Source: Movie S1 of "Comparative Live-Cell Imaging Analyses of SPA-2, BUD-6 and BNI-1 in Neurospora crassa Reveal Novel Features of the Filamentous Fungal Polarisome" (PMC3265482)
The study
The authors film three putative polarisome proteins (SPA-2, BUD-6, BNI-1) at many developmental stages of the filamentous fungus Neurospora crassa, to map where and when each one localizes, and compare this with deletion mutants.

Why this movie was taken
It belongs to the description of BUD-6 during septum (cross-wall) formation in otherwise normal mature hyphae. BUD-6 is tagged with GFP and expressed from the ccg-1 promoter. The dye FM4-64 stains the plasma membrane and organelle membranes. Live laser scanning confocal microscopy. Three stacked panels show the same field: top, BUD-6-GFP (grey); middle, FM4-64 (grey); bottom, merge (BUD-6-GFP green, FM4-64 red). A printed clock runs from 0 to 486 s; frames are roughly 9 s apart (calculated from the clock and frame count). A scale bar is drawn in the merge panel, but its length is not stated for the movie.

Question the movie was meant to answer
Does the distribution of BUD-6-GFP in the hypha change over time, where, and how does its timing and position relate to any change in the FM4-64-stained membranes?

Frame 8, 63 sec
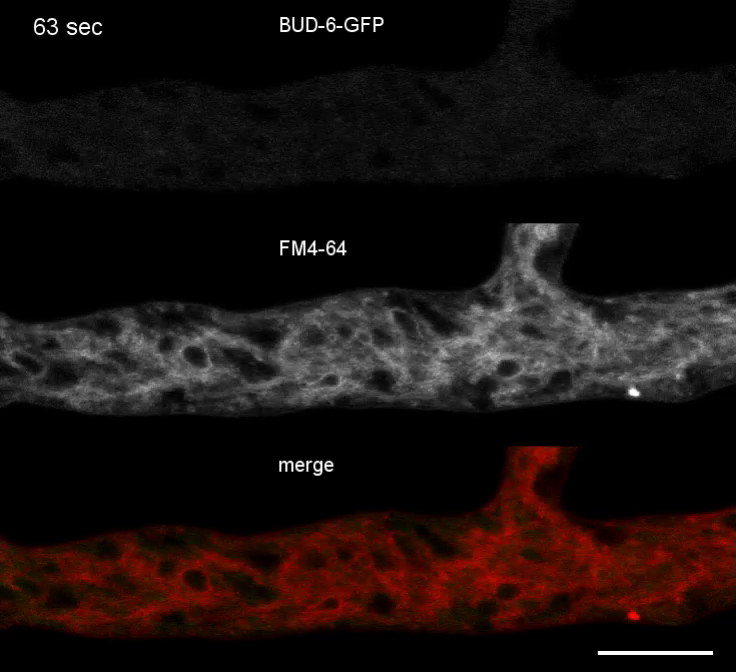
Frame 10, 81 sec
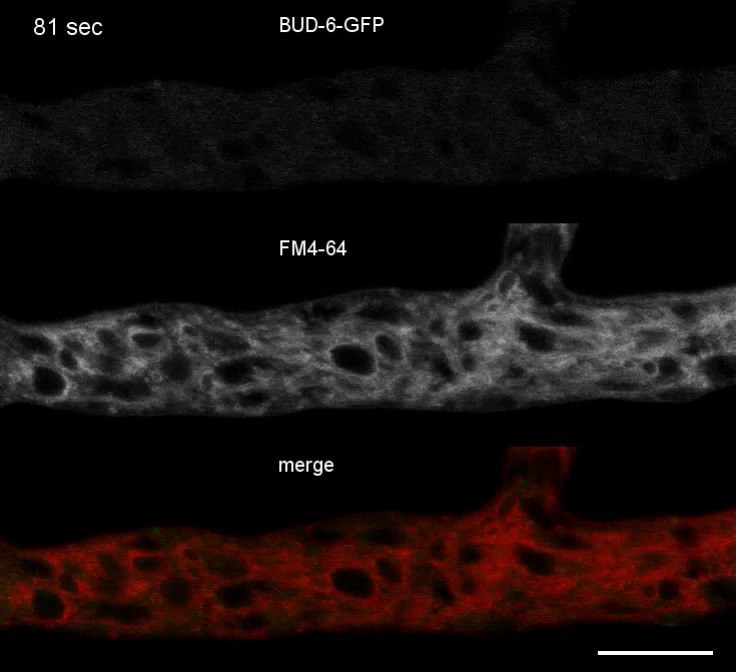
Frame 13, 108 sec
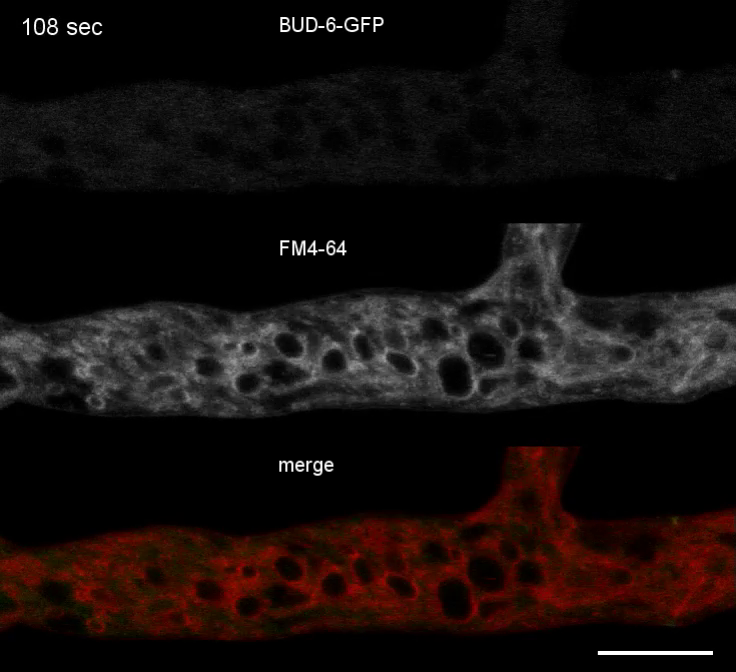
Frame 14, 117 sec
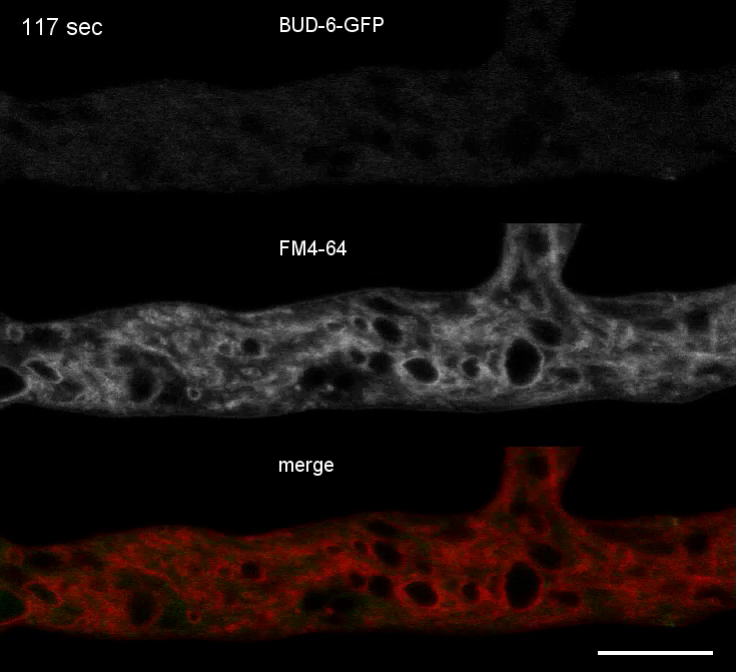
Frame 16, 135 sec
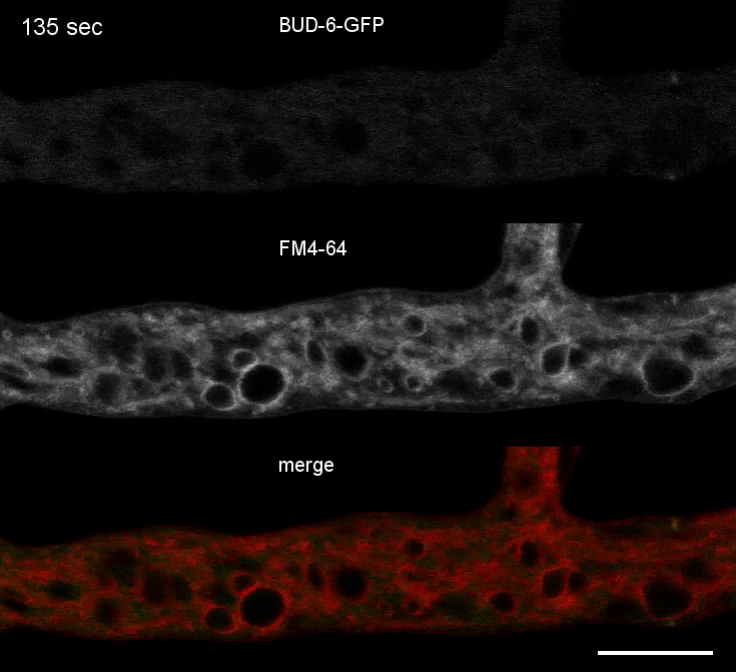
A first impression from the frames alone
BUD-6 is anchored at the cortex before the membrane visibly folds. Seen: faint facing BUD-6-GFP spots hold position from about 63-81 s (convincing by 90-108 s) while organelles stream past. FM4-64 ticks follow at 108-117 s on the branch side and about 144 s opposite. Known: a septal actin tangle precedes ingrowth in Neurospora, and BNI-1 joins at the tangle-to-ring transition. Inference: BUD-6 arrives at or near that transition and is tied to something that does not flow. The lead is approximate because the first signals are near noise.

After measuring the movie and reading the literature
BUD-6 marks septum site before membrane ingrowth
In one filmed cross-wall of the mould Neurospora, the protein BUD-6 gathered at two fixed, facing points on the cell edge roughly half a minute before the membrane could be seen growing inward there, as the authors already reported and pictured from this same movie.

What could not be tested comes first. There is one septum, no actin marker and no photobleaching, so mechanism, molecular anchoring and generality are untested. The FM4-64 test is also weak for short folds: ticks like the first visible ones, planted elsewhere, passed the control 95th percentile in only 26-51 of 64 places (branch side) and 16-32 of 64 (lower wall).

Within that limit the observation holds, in 1 of 1 septum and on 2 of 2 walls. BUD-6 gathers at facing points of the cortex, lower wall near frames 8-9 and branch side by frames 10-11, while the membrane looks flat; ticks follow at frame 14 and about frame 17. GFP exceeds every matched cortical position from 72 s (lower) and 81 s (branch side); FM4-64 does so at 144 s and 135 s. Averaging frames 9-12, GFP contrast is about 2.1 on both walls with no control as high, while FM4-64 is 1.10-1.14, equalled by 19% of controls. Planted early GFP spots would mostly have been seen before frame 9, so the onset is not just fading haze. I keep a branch-side lead of 27-54 s and no secure figure for the lower wall.

The site holds to about 1 pixel from frame 9 to 26 while organelles stream, and the bright FM4-64 particle passing at frame 9 is displaced from the spot and contributes at most about 4 grey levels. The branch-side GFP peak stays at the wall until about frame 13 and then moves inward with the tick, which argues against ingrowth already under way.

The interpretation is partly supported. A stationary site is seen; a tether is inferred. The link to the tangle-to-ring transition rests on published timing: actin tangle more than 5 min before ingrowth, BNI-1 at -3:20, BUD-4 at -2 min; the lead here is shorter.

The source paper reports the finding from this movie: recruitment 'shortly' or 'seconds' before invagination, Fig 1F with arrowheads on these spots, the Discussion, Fig 15F and Table 3. Figs 6, 11, 13 and 14 show the related septa. What remains is a noise-matched estimate and a clock mismatch: by eye, the figure's times fit about 7.5 s per movie frame, not 9 s. No second BUD-6 septum was found in three other movies. Real, ordinary, already reported.

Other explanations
1) Ingrowth begins together with BUD-6 but is too short to see. For: planted short FM ticks were detected in only about 25-80% of places per frame. Against: the GFP peak on the branch side stays at row 72-73 in frames 10-12 and moves inward from about frame 13, when the tick appears; averaged FM4-64 in frames 9-12 is in control scatter. About 12%; not excluded for the lower wall. 
2) Bleed-through from the bright FM particle: displaced, at most about 4 grey levels, and the spot outlasts it. <2%. 
3) Random cortical noise: no control position matches in averaged frames. <1%. 
4) Older ring hidden by early haze or focus: planted GFP spots would mostly have been seen (45-64 of 64 above p95), but a focus change is not simulated. About 8%. 
5) BUD-6 as an early landmark rather than ring component: raised by the authors; cannot be separated without co-imaged actin. About 15-20%.

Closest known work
PMC3265482 (opened): same movie, same claim. Left as new: only a noise-matched, sensitivity-tested lead estimate for one septum and the clock mismatch. PMC4011870 (opened): in Neurospora, actin tangle >5 min before ingrowth, BNI-1 at -3:20, CHS-1 about -2:20, BUD-4 cortical spots at -2 min, then ring at leading edge; same geometry and order, other proteins, BUD-6 not found by word search. PMC3804505 and PMC3998894 (search results only, not opened): Neurospora septation kinases. Aspergillus BudA is known here only through the source paper.

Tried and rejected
Rejected: bleed-through, random noise, site drift, haze masking as the main cause of GFP onset. Weakened: the lower-wall lead of 72 s, because planted early ticks were detected in fewer than half of places. Automatic tick-length tracing failed on organelle-rich frames and was not used for extrapolation. No second BUD-6 septum found. First script failed on import.

